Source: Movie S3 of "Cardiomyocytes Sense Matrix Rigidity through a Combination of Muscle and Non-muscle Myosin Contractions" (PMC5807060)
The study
The authors plate freshly isolated neonatal rat cardiomyocytes on fibronectin-coated silicone (PDMS) nanopillars or flat gels of different stiffness, and test how the cells apply force to and sense their surroundings.

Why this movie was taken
It follows an untreated cardiomyocyte on the softer of two filmed pillar arrays (0.5 µm diameter, 1.7 µm tall, about 3 pN/nm, 1 µm centre to centre). Pillars carry quantum dots; their displacements are drawn as vectors over bright-field images (grey). The red and green vector colours are not explained; the black line is probably the cell outline. One frame per hour; the printed clock runs from 0 to 9 h. Imaging of such cells began after about 4 h of initial spreading; whether 0 h is that point is not stated. Frames were chosen with the cell relaxed between beats. No scale bar.

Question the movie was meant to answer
How do the cell's outline and the pillar displacements change over hours on softer pillars, and where are pillars displaced?

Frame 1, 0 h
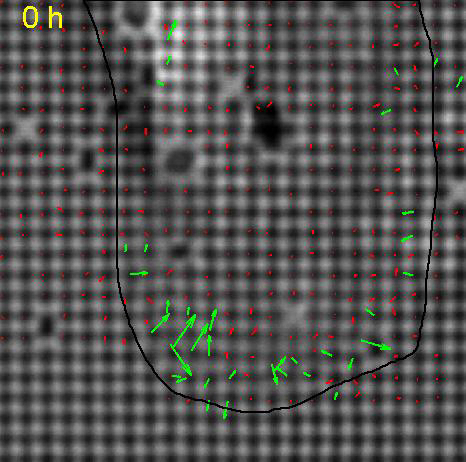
A neonatal heart muscle cell grips fibronectin-coated pillars through integrin adhesions, which link the extracellular fibronectin to actin inside. Two contractile systems can load these adhesions: sarcomeres, which shorten with each calcium-triggered beat, and non-muscle myosin, which in heart muscle cells supplies a baseline tension between beats (PMC12412656). Each pillar is a small spring, so its bending reports local force, and at about 3 pN/nm modest pulls should bend it visibly. Because the frames were chosen between beats, the vectors should reflect mainly resting tension. The experiment asks whether, on this soft support, the cell keeps its adhesions and shape over hours, and where it pulls.

At the start the cell is already spread, about 15 pillars (roughly 15 µm) wide, with a smooth, rounded end; the rest extends out of view. A refractile, shadowed mound near the edge of view is probably its thick, still raised cell body; three displaced pillars lie under it, where refraction could mimic bending. The cell loads its pillars unevenly. The largest displacements cluster near one corner of its end, mostly pointing into the cell, as expected for inward traction, while a few there and at the opposite corner point outward. Nearby pillars moving in different directions may mean local contractile units. The sides show only scattered pulls, and most other interior vectors are as small as those outside the cell, so they are probably near measurement noise.

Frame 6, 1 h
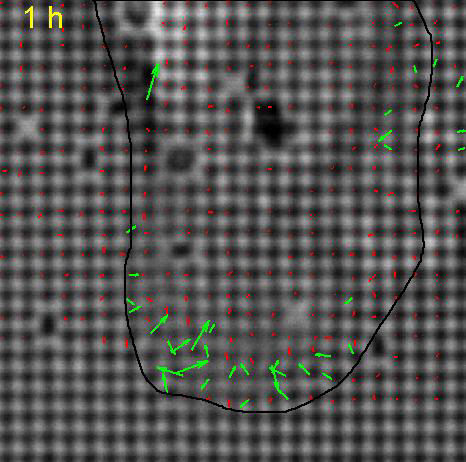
The cell is giving up ground at one corner while holding on at the other. Over this hour the corner opposite the main traction cluster pulled back by about two pillar spacings (roughly 2 µm), leaving a slanted edge, and both flanks moved in by up to about one spacing. The strongly bent pillar at the lost corner, which had leaned outward, is now near baseline, as are three along the adjoining side, so the cell has probably let go of them or stopped loading them. Weak adhesion reinforcement on this soft support could explain this, but so could ordinary edge turnover.

The tip of the end stays in place, and the other corner remains the main pulling site. Its pillars have changed direction, some now pulled toward one another, so tension there is being remodelled rather than held fixed, which keeps local contractile units plausible. A few new deflections appear farther up both flanks. The longest, on the flank above the main corner, borders the bright raised cell body, so it may be a refraction effect rather than traction; a shorter inward pull on the opposite flank is free of that problem, but pillars outside the cell show nearly as large deflections.

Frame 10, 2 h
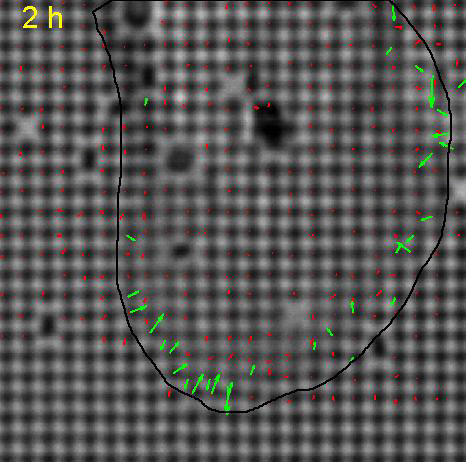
The cell is pushing one flank back out and gripping it anew, so the previous hour's retreat there was not a one-way loss of hold. The flank on the retracted side now lies about 1.5 pillar spacings (roughly 1.5 µm) farther out in its middle stretch. Pillars just inside that edge are newly bent, mostly inward or along the edge, as expected if protruding membrane formed integrin adhesions and actomyosin then loaded them. Some pillars beyond the outline were already deflected there at 1 h, so the earlier edge may have been drawn too far in.

The main traction corner is remodelling too: its edge has drawn in by nearly one spacing, and its pulls are smaller and more uniformly inward, with fewer converging pairs, weakening the case for local contractile units there. One pillar at the tip still leans strongly outward. Most pulls across the rest of the tip have faded, so the grip has moved from the tip to the regained flank. The bright raised body beside the other flank has largely faded, probably because the thick part of the cell flattened or moved out of view, and the large deflection beside it is gone too. The interior stays quiet, placing resting tension at the periphery, probably through non-muscle myosin. Overall, this favours ordinary edge turnover over progressive detachment so far.

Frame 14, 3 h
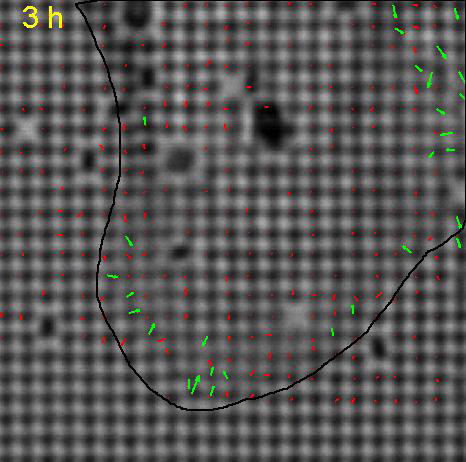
The cell is spreading outward along both flanks, yet it pulls less on its pillars, so over this hour spread area and resting force go in opposite directions. At the main traction corner the edge advances by about one spacing, recovering the ground lost by 2 h. Several pillars there have relaxed to near baseline, including the strongly bent one at the tip, and the remaining pulls are shorter. A strip two or three pillars wide just inside the new edge is almost unloaded. Protrusion, probably driven by actin polymerisation, has likely run ahead of adhesion maturation there, while older adhesions released or lost myosin tension.

The opposite flank now extends out of view, with modest deflections near its margin, many oblique rather than straight inward. Part of this advance may be redrawing, since a pillar outside the 2 h outline was already bent. Below it the slanted edge of the lost corner draws in by up to 0.7 spacing, with hardly any bent pillars. The interior stays quiet. The cell is not detaching, but its strong grips still seem short-lived.

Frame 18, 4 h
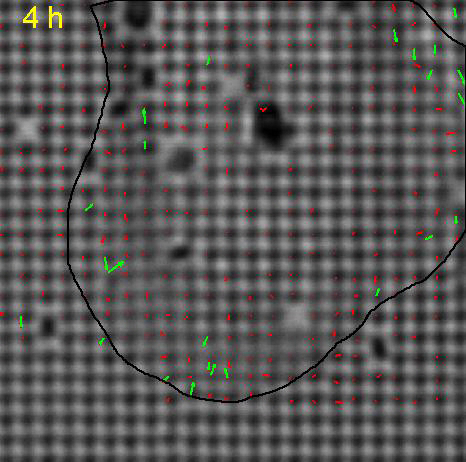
The cell keeps pushing membrane outward while its grip lags behind. On the flank beside the main traction corner, the edge advances by up to about two pillar spacings, probably by actin polymerisation. Most of the row of inward pulls there at 3 h has fallen to near baseline. One strong inward pull and a few smaller deflections replace them, so the new margin is lightly loaded, which supports protrusion running ahead of adhesion maturation.

Near the tip, the unloaded strip gained at 3 h was not consolidated: the edge withdraws by up to about one spacing, and only a few small pulls remain near it. A cluster just inside persists, so not every load there is lost within an hour. The opposite flank retreats in its upper part and advances lower down, with several pulls fading.

One comparable deflection lies well outside the cell, so isolated small vectors deserve caution. The cell is changing shape by local exchange of territory, with little strengthening of its grip.

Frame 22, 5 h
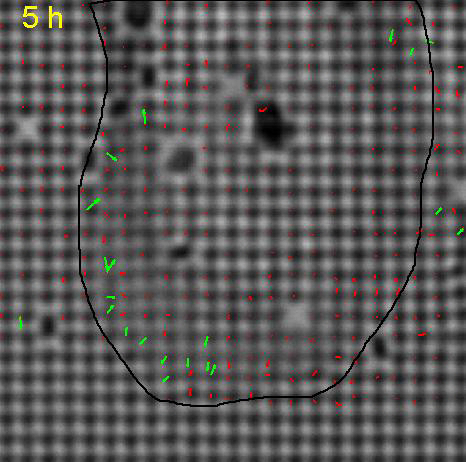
The cell is now shifting its grip: it loads its main traction corner again while giving up the opposite flank. Around that corner the edge moves out by up to about one pillar spacing, and a band of newly bent pillars lines it from flank to tip, many along the inward-outward axis. Here adhesions have probably formed or matured enough for actomyosin to load them, so protrusion is no longer simply outrunning grip. The individual pulls are short, however, and because the other flank unloads, the cell as a whole bends its pillars slightly less than an hour ago. The converging pair and the cluster near the tip persist, showing that some sites stay loaded beyond an hour.

On the opposite flank, the margin comes back into view, having withdrawn by at least 1.5 to 2 spacings, and most pulls in its upper part fade, consistent with release. Two bent pillars lie outside it, perhaps still held by thin, undrawn membrane. The lower corner on that side advances by a little over one spacing but stays weakly loaded, so protrusion alone does not ensure force. The isolated vector far outside the cell recurs at the same pillar, though it was near baseline at 3 h, so it is more likely a tracking or pillar fault than traction.

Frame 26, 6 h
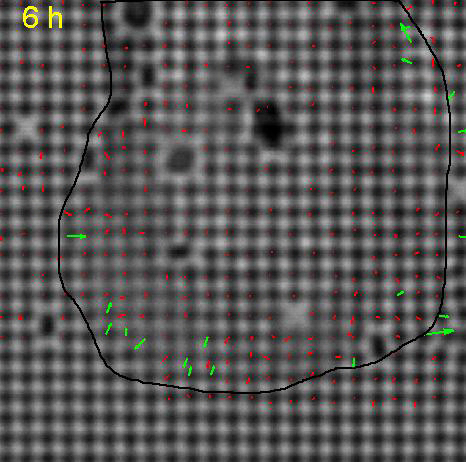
The cell is retaking the flank it gave up at 5 h while concentrating its grip at fewer sites. The opposite flank advances by about one pillar spacing in its middle and about two at its lower corner, where one pillar now bends strongly outward. Simple inward traction would not do this; a local contractile unit or membrane pushing against the pillar could, as could tracking error. Most other new ground there is weakly loaded, again suggesting protrusion ahead of adhesion maturation.

The flank beside the main traction corner also moves out about one spacing. A single strong inward pull appears just behind its new edge, while three pulls farther up and the converging pair fade. The tip withdraws by up to a spacing, yet several pulls in the cluster behind it persist, so these adhesions probably outlast the moving edge.

The isolated vector far outside has shrunk to a small deflection. A pillar with no cell on it can therefore drift in and out of the range of the weaker pulls, so single small deflections remain uncertain.

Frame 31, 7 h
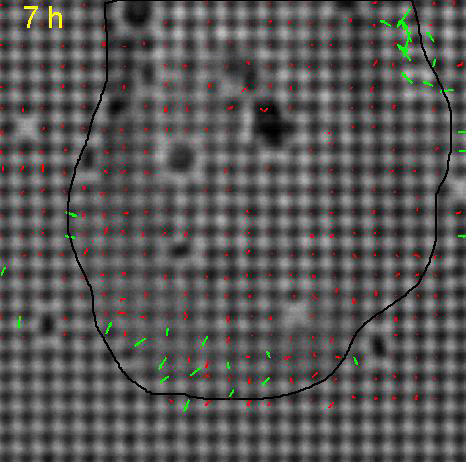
The cell pulls back from its lower corner on the opposite flank and concentrates grip at two other sites. That corner, extended but weakly loaded at 6 h, withdraws by about two pillar spacings. The pillar there that bent strongly outward now stands outside the cell near baseline, as an elastic post would after release, although a 6 h tracking error remains possible. This fits the idea that ground gained without sustained loading is easily lost.

Higher on the same flank, about seven pillars are now clearly bent, in mixed inward and edge-parallel directions. Local adhesions there have probably strengthened or been loaded by actomyosin, even though the edge shifts by only about half a spacing.

Behind the tip, several pulls persist and new ones spread across its width, while the tip edges out by under half a spacing. The flank beside the main traction corner draws in by about one spacing, and its strong pull shrinks. Deflections outside the cell, one new and one back at the same far pillar as at 5 h, still warn against reading small vectors singly.

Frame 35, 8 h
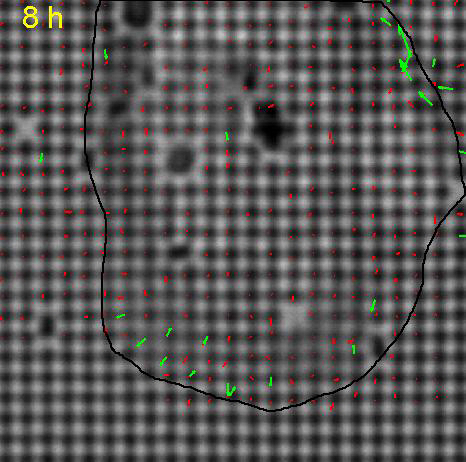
The cell is still trading territory around its rim, while its two main gripping sites hold. Its lower corner on the opposite flank returns by nearly two pillar spacings, so the loss at 7 h was temporary. Only two pillars are clearly bent there, again suggesting that protrusion precedes adhesion maturation and loading. Higher on this flank, the edge extends a lightly loaded point about 1.5 spacings outward.

Beside the main traction corner, the flank withdraws by nearly two spacings. The two pillars bent at its former margin are now outside and near baseline, consistent with adhesion release.

Several pulls behind the tip persist, though fewer than at 7 h, even as the edge retreats beside them and advances at the tip. The upper cluster on the opposite flank also stays strongly loaded, with its largest pulls now nearly parallel to the margin, while its edge draws in by about one spacing. Some adhesions therefore probably sustain tension for over an hour, independently of local edge movement.

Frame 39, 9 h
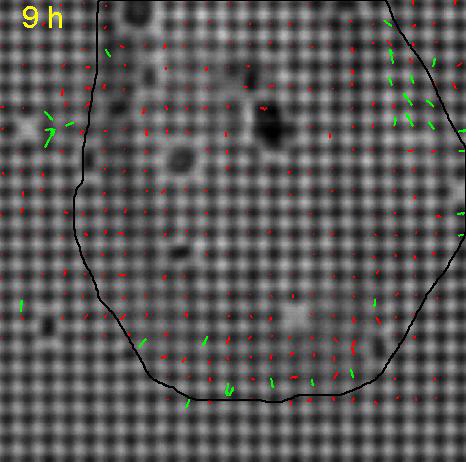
The cell redistributes its grip as it regains ground. In the upper cluster on the opposite flank, the strongest edge pulls give way to about eight shorter deflections, reaching two or three pillars inward and mostly oblique or parallel to the margin. The edge there barely moves, so actomyosin has probably rearranged to share load among more adhesions.

Lower on this flank the margin advances by at least 1.5 spacings, and the flank above the main traction corner by a similar amount, but both gains are largely unloaded. The corner itself withdraws by about one spacing and several of its pulls fade, while a sparse row persists along the tip. At least six deflections lie outside the cell, more than in any earlier hour. One beyond the tip and one beside the upper cluster could be pillars held by undrawn membrane; the converging group beyond the other flank borders a pale defect in the array, so it is more likely a tracking or pillar fault than traction.

Over nine hours, this cell neither rounds up nor builds lasting grip everywhere: its edge fluctuates, and resting traction stays patchy and mainly peripheral. Comparison with stiffer pillars must show whether softness causes this.

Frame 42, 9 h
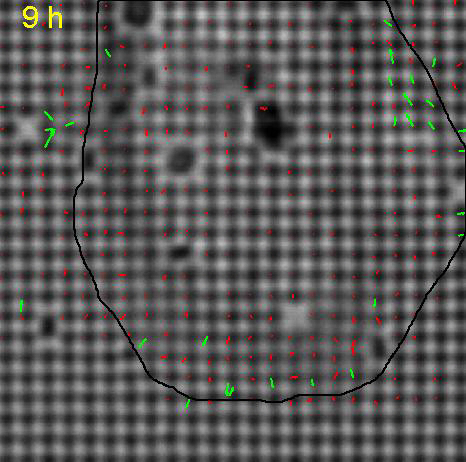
The cell shows no new behaviour here: the clock still reads 9 h, and the outline and every pillar deflection are the same, so this is the same time point held on screen. The unchanged pulls therefore say nothing about how long these adhesions last.

The 9 h state still shows resting tension mainly near the rim, in the oblique cluster on the opposite flank and the sparse row along the tip, with a quiet interior. Actomyosin probably loads only some of the edge adhesions at any one time.

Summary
This heart muscle cell grips fibronectin-coated pillars through integrin adhesions, and actomyosin bends the pillars. Because the frames were chosen between beats, bending should mostly report resting tension, probably with a large non-muscle myosin share, as described for heart muscle cells (PMC12412656), although neither myosin nor adhesions were imaged.

At 0 h the cell pulls hardest at one corner of its rounded end. By 2 h a bright mound, probably its raised cell body, has faded. By 3 h it has lost its opposite corner, yet one flank has spread out of view and the strongest pulls have relaxed. At 5 h many modestly bent pillars line the main corner and the adjoining flank while the opposite flank withdraws. From 7 to 8 h strong traction builds high on that flank, then spreads inward over more, less bent pillars at 9 h. Some sites near the tip stay loaded for hours. New ground often carries little load, consistent with actin-driven protrusion preceding adhesion maturation, and some of it is soon lost. The cell neither rounds up nor progressively detaches.

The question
The movie answers this partly. The visible outline fluctuates locally by about one to two pillar spacings per hour, without net shrinkage: the visible area is about 280 µm² at 0 h, 262 at 1 h and at least 300 at 9 h, while the tip ends within half a spacing of where it began. Displacement is patchy and mainly within three pillars of the rim. Summed over the clearly bent pillars inside the cell, it falls by about 60% between 0 and 5 h and then stays low, with a partial rise at 7 h; the corner pulls never regain their 0 h size. The interior stays mostly near noise.

In the companion movie on stiffer pillars, the cell's end advances by about nine pillar spacings over the same nine hours, so the lack of net advance here is not general. That is one cell on each array, so softness is not shown to be the cause. The cell extends out of view, outlines may be imprecise, the vectors have no stated scale, and some outside the cell, including several at the image border and beside an array defect, are probably errors.

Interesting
1. One pillar two to three spacings inside the main corner is bent similarly at every hour from 3 to 9 h while the edge moves around it. A long-lived adhesion could hold it, or the pillar may have acquired an offset; it was only slightly displaced at 2 h, which argues against an original fault. Confidence is low to moderate. Detaching the cell should return a loaded pillar to rest; tagged paxillin would show an adhesion.

2. Neighbouring pillars sometimes lean in different or converging directions (0 and 1 h; a flank pair at 4 and 5 h; a tip pair at 8 and 9 h). Local contractile units, which bend adjacent pillars toward each other in other cells (PMC7672867) and load early adhesions (PMC6726830), could do this, but so could tracking faults, since a converging group also appears outside the cell at 9 h. Confidence is low. Faster imaging with labelled myosin II, with and without blebbistatin, would test it, though blebbistatin also inhibits cardiac myosin, so selective non-muscle myosin knockdown is needed too.

3. Many pulls in the upper flank cluster at 8 to 9 h run oblique or parallel to the margin. Tension along peripheral actin bundles could cause this. The orientation is moderately certain, the cause much less so. Live actin imaging and laser cutting of a bundle would test whether those pillars relax.

